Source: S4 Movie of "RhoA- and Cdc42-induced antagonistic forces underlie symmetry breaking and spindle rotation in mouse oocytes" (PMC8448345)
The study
The authors film live mouse oocytes (OF1 strain), arrested in metaphase II and then activated with ethanol instead of sperm so that they resume the second meiotic division. They test which forces act on the spindle and the chromosomes, and measure movement of the cytoplasm.

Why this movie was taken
It is part of the basic description of cytoplasmic streaming, at high time resolution, in an activated oocyte with no inhibitor. Single panel: brightfield in grey with H2B-mCherry (DNA) in yellow. Coloured arrows are particle image velocimetry (PIV) vectors, calculated from the images and smoothed in space and time; their colour gives the speed of tracked particles. The arrow at top right is a reference for 0.35 µm/min. No vectors are drawn in the first and last frames. Single confocal plane, 63× objective, 37 °C, one frame per min, printed clock 0 to 69 min. The clock's zero is not defined in the caption. Scale bar 10 µm.

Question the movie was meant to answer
How does the cytoplasm move during the division, in which direction, where and when, and how does this relate to changes in the DNA and cell shape?

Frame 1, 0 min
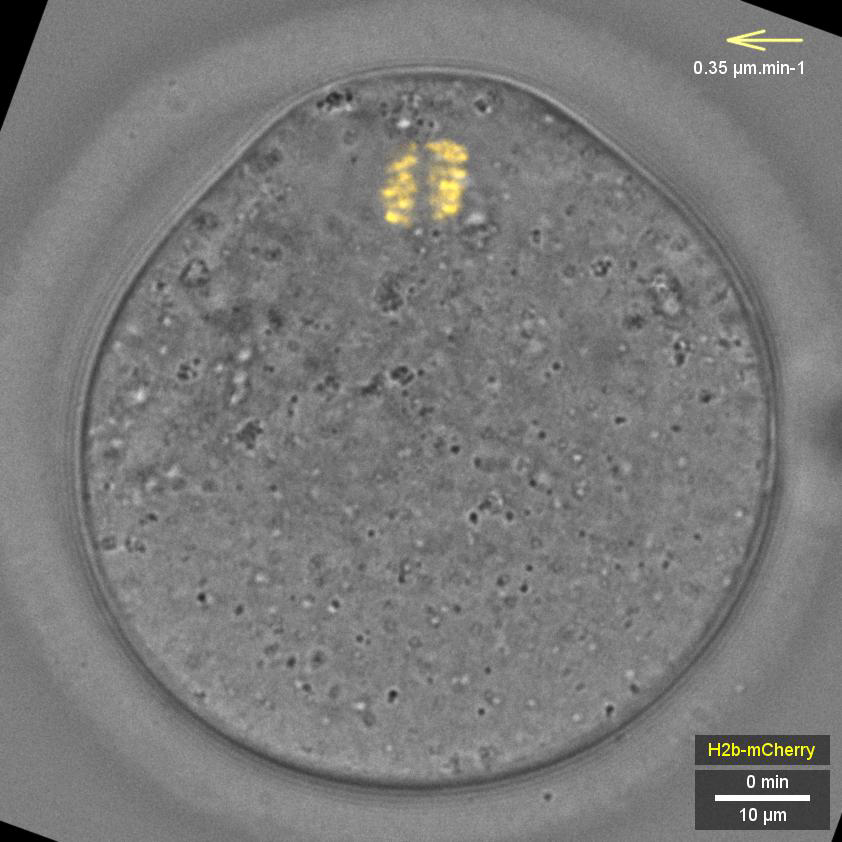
The mouse egg, about 70 µm across, has left metaphase II arrest and is in early anaphase II. H2B-mCherry marks two parallel chromatid sets, their centres only about 5 µm apart, so cohesion has been lost and separation has begun. The sets lie side by side at similar depths under the nearby cortex, so the unlabelled spindle still lies roughly parallel to the surface. Neither set is yet clearly destined for the polar body.

In such eggs, chromatin-generated Ran-GTP is known to organise an overlying cortical cap of Arp2/3-nucleated actin, flanked by myosin II. Actin flow along this cortex can drive cytoplasm toward the spindle through the interior and back along the sides, helping hold the spindle at the cortex. Ethanol triggers a calcium rise that, through APC/C, destroys securin and cyclin B. Normally the spindle then rotates, sending one set into a small polar body while the egg keeps the other.

The cell already tapers toward the chromatids, with flattened flanks, perhaps reflecting uneven cortical tension; actin and myosin are not labelled. Granules throughout the cytoplasm serve as flow tracers. With no vectors here, streaming cannot yet be judged; the movie will test how its direction and speed change as the chromatids and cortex move.

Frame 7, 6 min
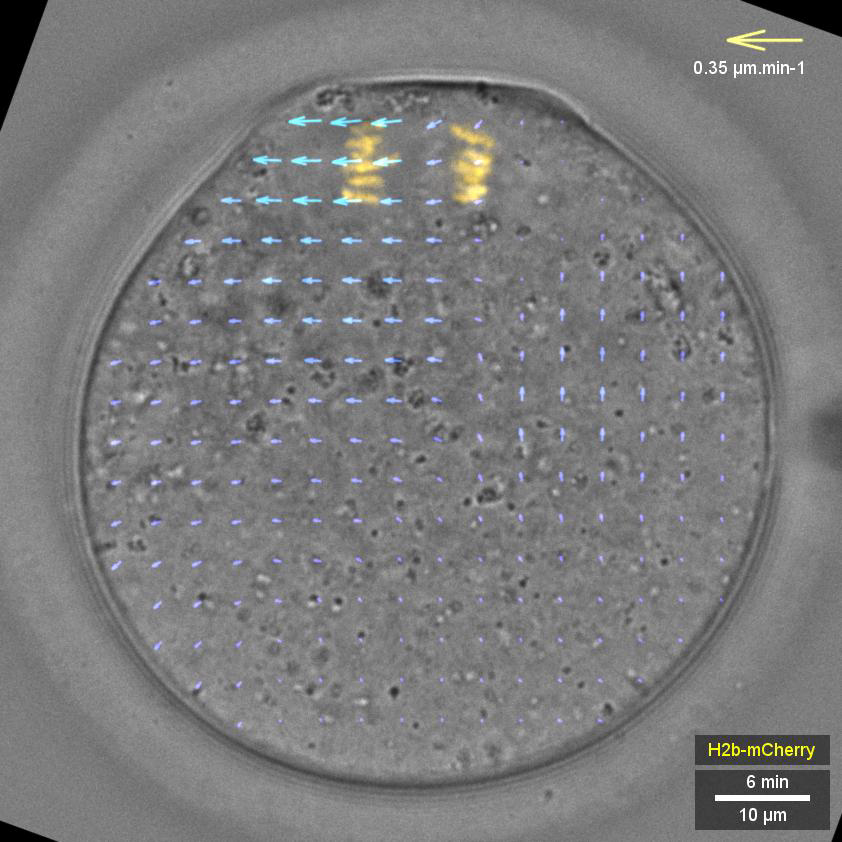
The egg is carrying anaphase II forward: the chromatid sets move from about 5 to 11–12 µm apart, at over 1 µm/min at first and more slowly in the last two minutes. Most of this separation is probably spindle elongation (anaphase B), though the unlabelled microtubules leave its share unknown. Both sets also come about 2 µm closer to the cortex and remain level, so the spindle has not yet rotated. The cortex above them flattens, with a shoulder forming beside one set, which suggests local contractility.

Until about 4 min the cytoplasm still streams much as in metaphase II. Central granules head for the spindle-side cortex at roughly 0.3–0.4 µm/min, while those on the flanks and at the opposite pole move much less. This inflow is then nearly spent, and the sets stop rising at about the same time, so cytoplasm and spindle probably shifted together. The first vectors, smoothed in time, show what follows: up to roughly 0.18 µm/min sideways past one set, with slower cortex-directed flow in the other half. Near the other set, the vectors do not match the chromatids' outward path, so streaming alone cannot explain separation.

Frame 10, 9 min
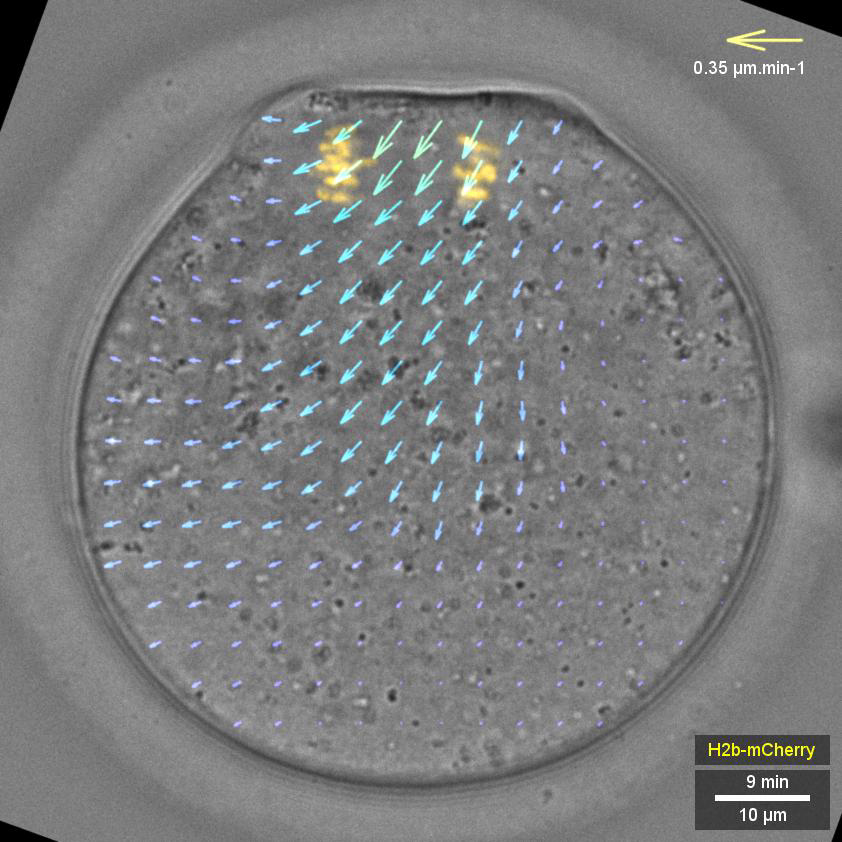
The egg has reversed the flow near its spindle: cytoplasm now streams from the spindle-side cortex into the interior, obliquely toward the flank of the faster-moving chromatid set. The flow turns inward between the sets by about 8 min and reaches roughly 0.2 µm/min there, while the cortex-directed stream in the other half disappears. Smoothing in time blurs the exact onset.

The cortex over the spindle has retreated about 1 µm and dips slightly between the sets, flanked by sharper shoulders. The inward flow is therefore probably driven by actomyosin contraction pushing cytoplasm away, perhaps the start of furrowing signalled by the central spindle, although neither is labelled.

Anaphase continues unevenly, reaching about 14–15 µm. One set moves outward at nearly 1 µm/min, trailing a chromatin strand toward the midzone, while the other nearly holds its place against the flow. Granules around the faster set drift the same way at only about 0.4 µm/min, so streaming may help it but cannot account for the separation, and spindle elongation probably dominates. Both sets remain level; rotation is not yet evident.

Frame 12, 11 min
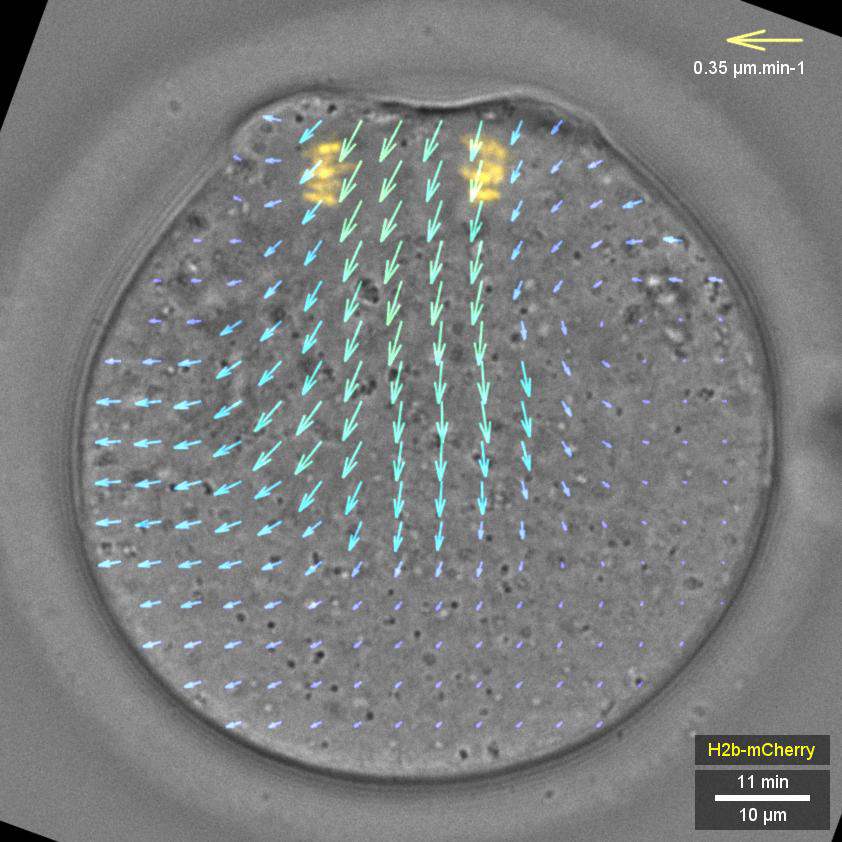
The egg is now driving a deeper, straighter inward stream while its cortex folds in between the separating chromatid sets. The dip grows to roughly 1 µm and lies nearer one set than the midpoint, with cortex rounding up on either side. Peak flow stays near 0.2 µm/min, but the fast stream now passes the cell centre and points more directly at the opposite pole. The dip and stream strengthen together, supporting actomyosin ingression that squeezes cytoplasm inward, though timing alone cannot prove the cause.

The stream fades before the opposite pole and partly bends toward one flank, while weak inward vectors appear along the other. No closed return loop is visible, so fluid probably also returns outside this optical plane.

Anaphase widens from about 14–15 to nearly 17 µm. Both sets now move outward, the previously stalled one against the sideways flow component, so spindle elongation still best explains separation. They remain nearly level: rotation has not clearly begun, and neither set is selected for the polar body.

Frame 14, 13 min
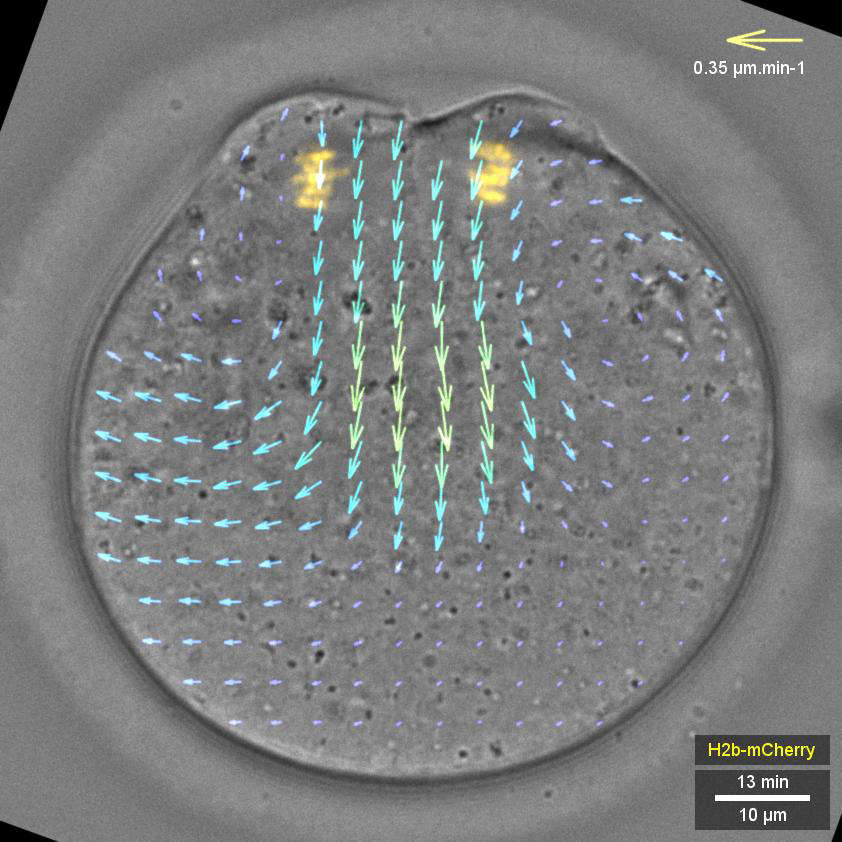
The egg's cortical fold is sharpening into a furrow-like notch between the chromatid sets, and inward streaming is becoming a circulation. Over two minutes the dip deepens from about 1–1.5 to 3 µm and moves close to the midpoint between the sets. That position supports signalling from the central spindle to contractile actomyosin, though neither is labelled.

Cytoplasm descends almost straight through the cell, with the fastest part, slightly over 0.2 µm/min, now nearer the cell centre. Weak vectors along both flanks turn toward the spindle-side cortex, including beneath one shoulder: the first sign of in-plane return flow, though still lopsided and incomplete. This is opposite to metaphase II streaming; other work found that Arp2/3 inhibition in metaphase II eggs causes a similar, myosin II-dependent reversal.

Anaphase widens from about 17 to 19 µm, each set moving outward near 0.5 µm/min, across the inward stream. Both lie marginally deeper but remain nearly level, so neither is committed to extrusion.

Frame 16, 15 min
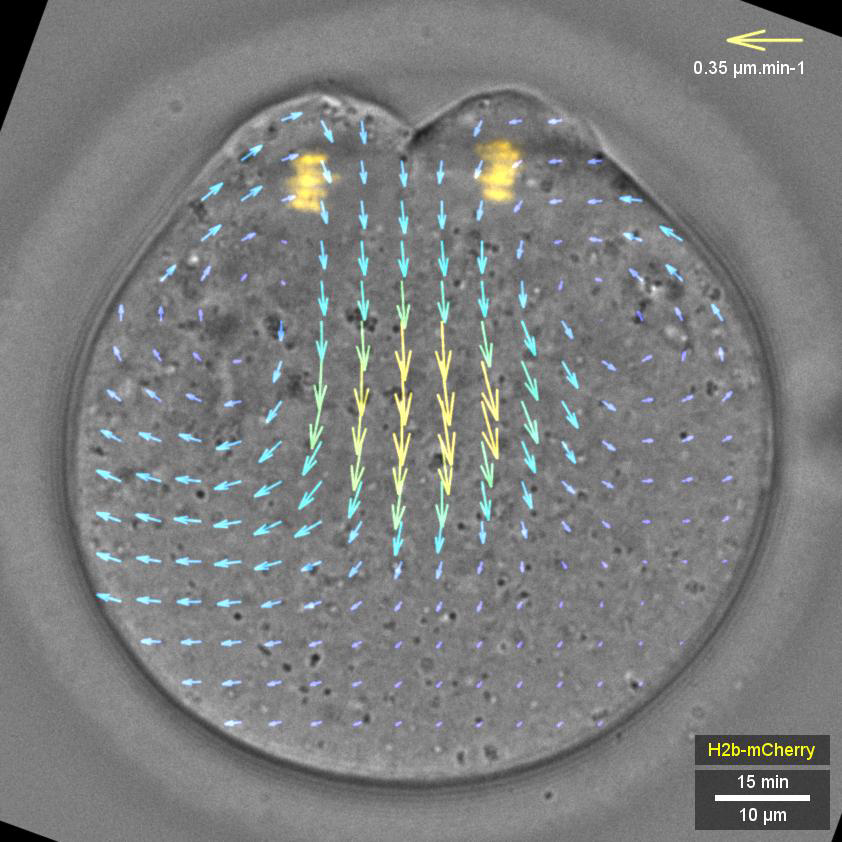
The egg is now cleaving inward between two rounded bulges, one over each chromatid set, and its streaming has organised into two lopsided circulations. The furrow deepens from about 3 to 5 µm while staying close to the midpoint between the sets. Cytoplasm climbs both flanks, now curves over one shoulder, and turns inward beside the furrow.

Flow weakens next to the furrow but the vectors reach about 0.26 µm/min near the cell centre. Ingression alone would probably not give this pattern. Cortical actomyosin moving toward the furrow may also drag the flank cytoplasm, feeding the central stream, but neither protein is labelled. Individual granules in the stream run at about 0.7 µm/min, so the smoothed vectors understate local speed two- to threefold. The stream is now faster than the chromatids, so its direction, not its speed, argues against it separating them: each set still moves outward while nearby cytoplasm moves inward or toward the furrow.

Anaphase slows, widening from about 19 to 20 µm. One set lies roughly 1 µm deeper than the other, a slight tilt that may be the first hint of rotation.

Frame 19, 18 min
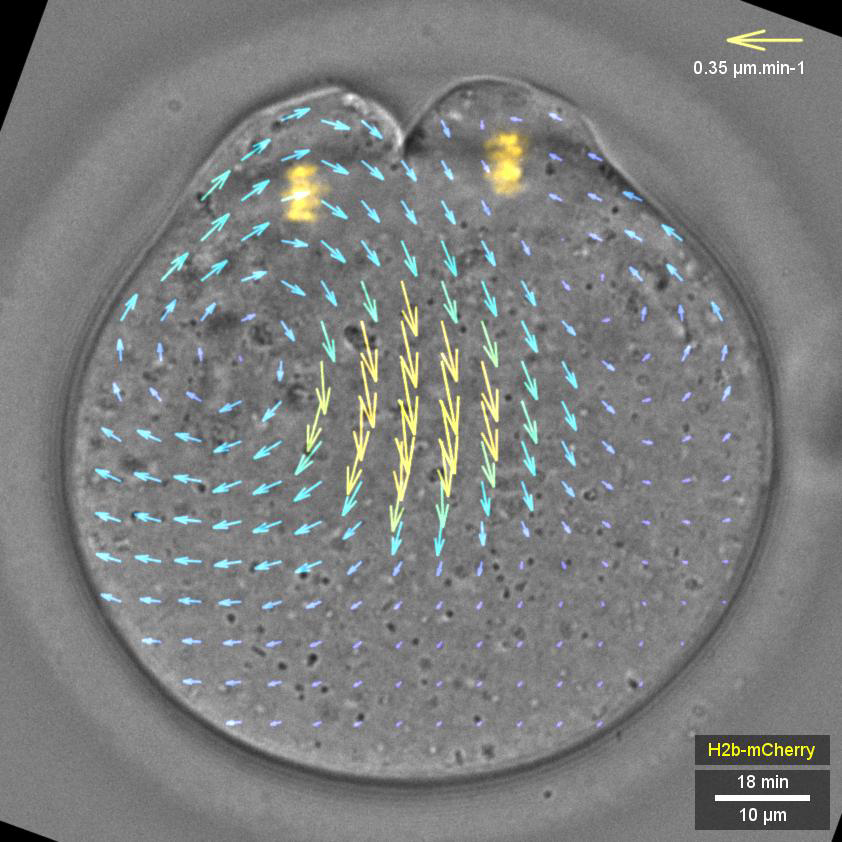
The egg has begun rotating its anaphase spindle. One chromatid set sinks about 1 µm while its sister rises nearly as much, so the tilt of their connecting axis grows steadily from about 3° to 8°. The cortex over the rising set bulges about 1 µm farther outward, making that set the probable polar body candidate, although extrusion has not started.

Streaming also loses its symmetry. The circulation beside the sinking set tightens into a nearly closed loop and crosses obliquely beneath the furrow. Around the rising set, granules first move toward the furrow and outward into the bulge at about 0.5 µm/min, then slow after 17 min, as if the bulge has filled; the smoothed vectors show only weak flow there. The central vectors approach 0.3 µm/min, but granules there slow slightly, from about 0.7 to 0.5 µm/min, so the stream is probably at or just past its peak. Unequal cortical contractility probably underlies both asymmetries. Simple drag is a poor explanation, because the sinking set moves outward and inward while local vectors point toward the furrow.

The furrow deepens by about another 1 µm and stays midway between the sets, now about 22 µm apart, consistent with continued central-spindle signalling.

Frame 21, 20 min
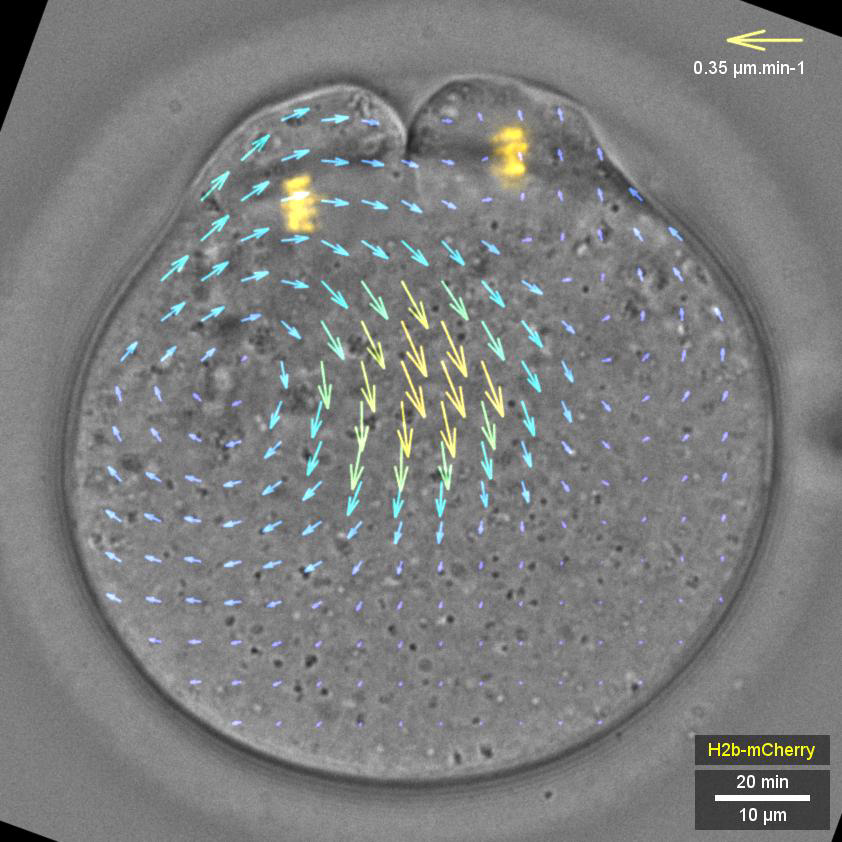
The egg keeps rotating its anaphase spindle. The axis between the chromatid sets tilts steadily from about 8° to 13° as one set sinks and the other rises by roughly 1 µm each. The sets also move apart, to about 23 µm, so spindle elongation probably continues alongside rotation. The rising set remains the likely polar body candidate.

The furrow narrows as the two bulges round up against each other, but its tip barely advances, so ingression may be pausing while the spindle turns.

Streaming reorganises with the tilt. Beside the furrow, cytoplasm now runs from the sinking set's side toward its sister, and weak flow around the rising set turns outward into its bulge. The central stream tilts toward that flank, shortens and slows slightly. Flow now agrees in direction with the rising set but is much slower, and it still does not match the sinking set's descent. It may therefore partly follow spindle rotation and bulging, rather than simply carry the chromatids.

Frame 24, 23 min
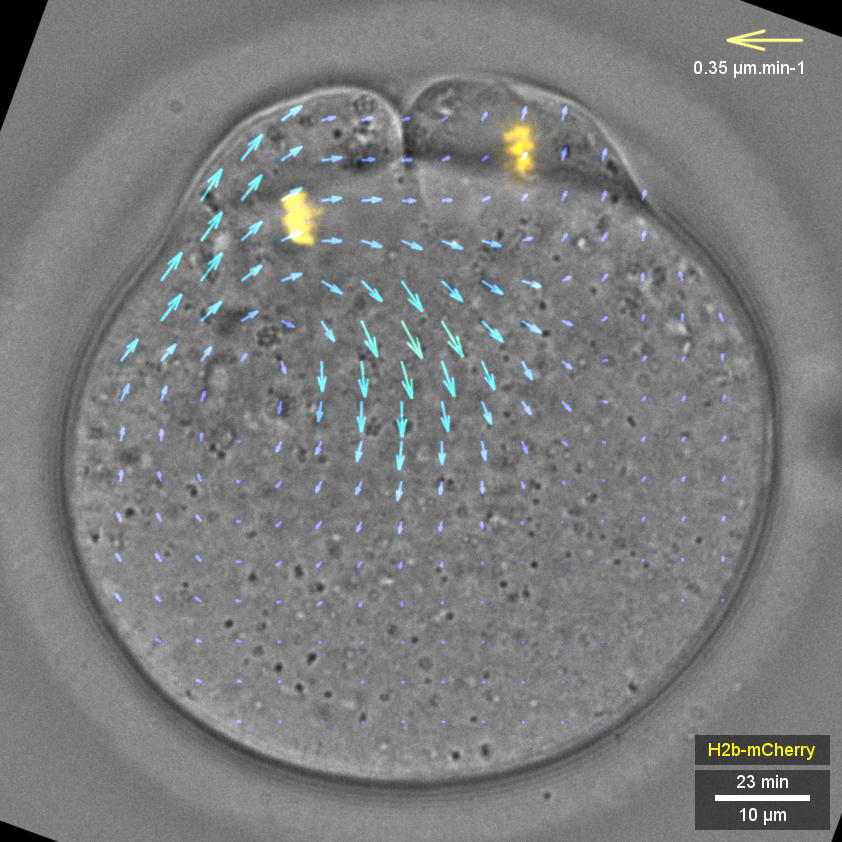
The egg keeps rotating its anaphase spindle, but more slowly, and the inward streaming that came with cleavage is dying down. The tilt of the axis between the chromatid sets grows from about 13° to 17°, at roughly half the previous rate. One set sinks about 1.5 µm, while its sister rises only about 0.5 µm and moves about 1 µm outward; they are now just over 24 µm apart. The rising set's bulge widens and meets the flank at a sharper corner, consistent with an emerging polar body.

The central stream holds its strength for about a minute, then weakens from roughly 0.25 to 0.2 µm/min and shortens, and the deep return flow nearly vanishes. Flow along the sinking set's flank persists, so cortical drive probably continues there. This set descends against the local cortex-directed vectors, which argues against passive drag.

The outer furrow barely deepens, but a faint line slants from its tip across the granule-poor midzone toward the rising set's side. It may be furrow membrane or midzone structure; without markers this is uncertain.

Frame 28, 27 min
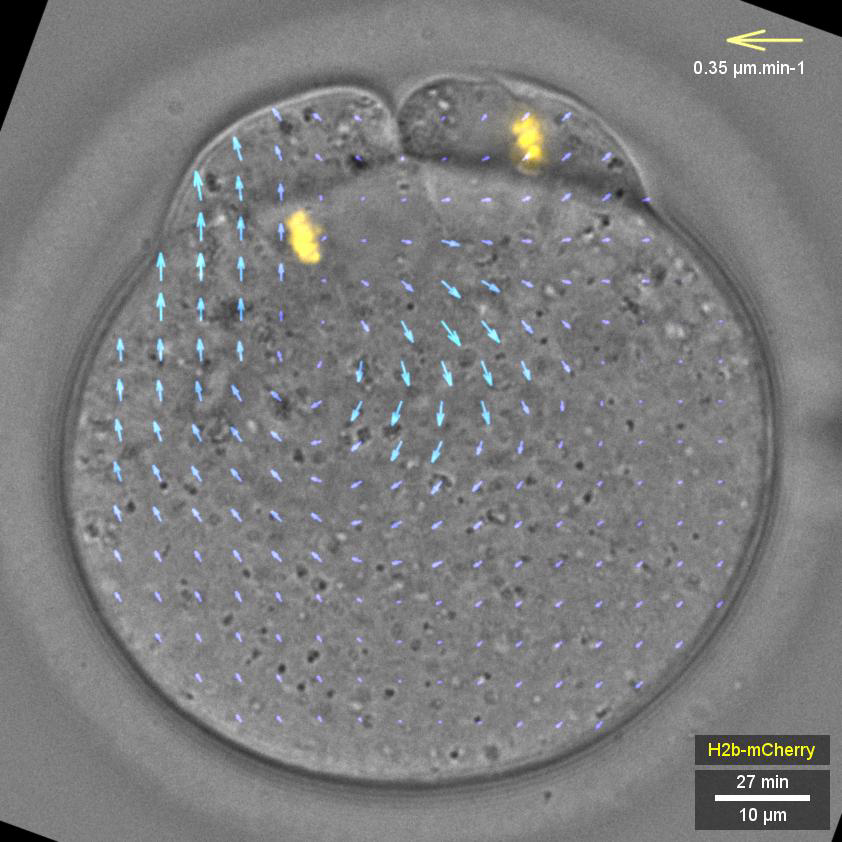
The egg keeps rotating its anaphase spindle: the axis between the chromatid sets tilts from about 17° to 23°, so the slowing I noted has not continued. One set sinks about 2 µm while its sister rises and moves outward by about 1 µm each, widening their separation to nearly 26 µm. The rising set sits well inside its bulge, still the probable polar body, but the furrow tip hardly advances and no abscission is visible.

Streaming loses its link with the furrow. The cross-flow from the sinking set's side fades, and the central stream weakens from about 0.2 to 0.14 µm/min and narrows toward the sister's side. Flank cytoplasm now flows straight into the sinking set's bulge, which swells sideways by about 1 µm. That cortex has probably relaxed relative to its neighbours. The set descends past this opposing flow, so drag cannot explain its internalisation; spindle rotation probably does.

Weak deep flow returns toward the same flank, though slight cell movement may contribute.

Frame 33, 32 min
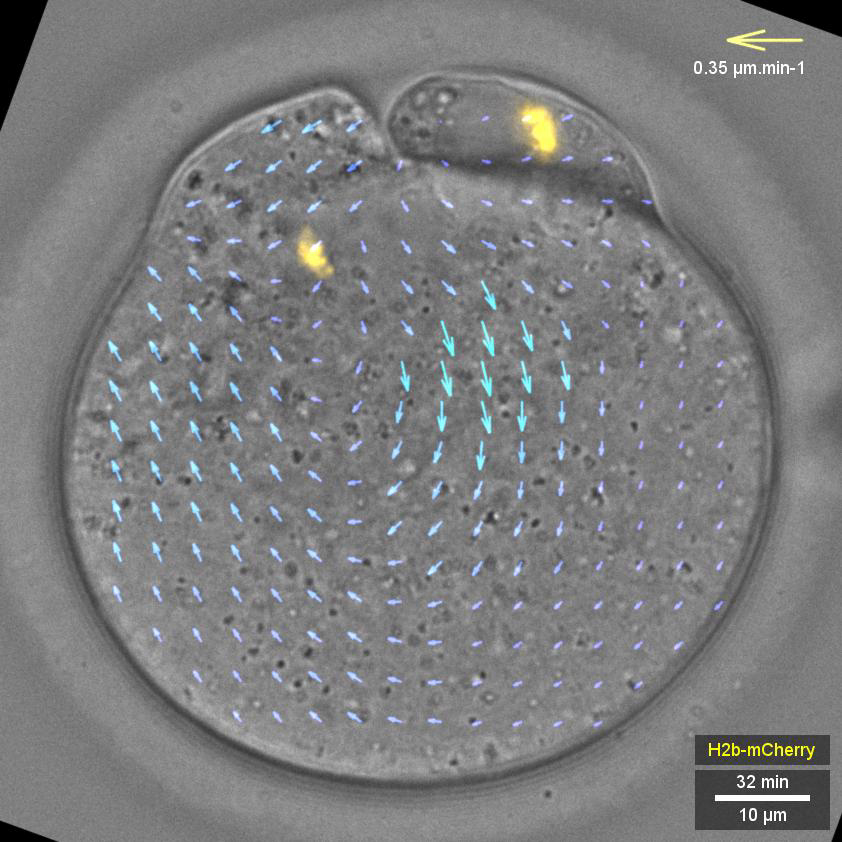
The egg begins to take back one of its two bulges, committing further to a single polar body. The bulge over the sinking chromatid set pulls away from its sister, opening the furrow into a wider V, and its corner with the flank smooths out. Cytoplasm that had been entering this bulge turns sideways by about 29 min and drains obliquely inward by 32 min, meeting the stream climbing the flank. Cortex near the furrow has probably regained tension while the flank yields. In other work, such paired cortical protrusions become asymmetric as spindle rotation draws one set from the cortex.

Rotation continues from about 23° to 29°, with separation widening only to about 27 µm. The sinking set moves inward and back toward the midline, against the mainly flankward flow near it, so drag still explains little.

The central stream recovers to about 0.17 µm/min, now beneath the future polar body, and feeds one broad loop up the opposite flank. The polar body's inner boundary sharpens, but membrane closure cannot be confirmed.

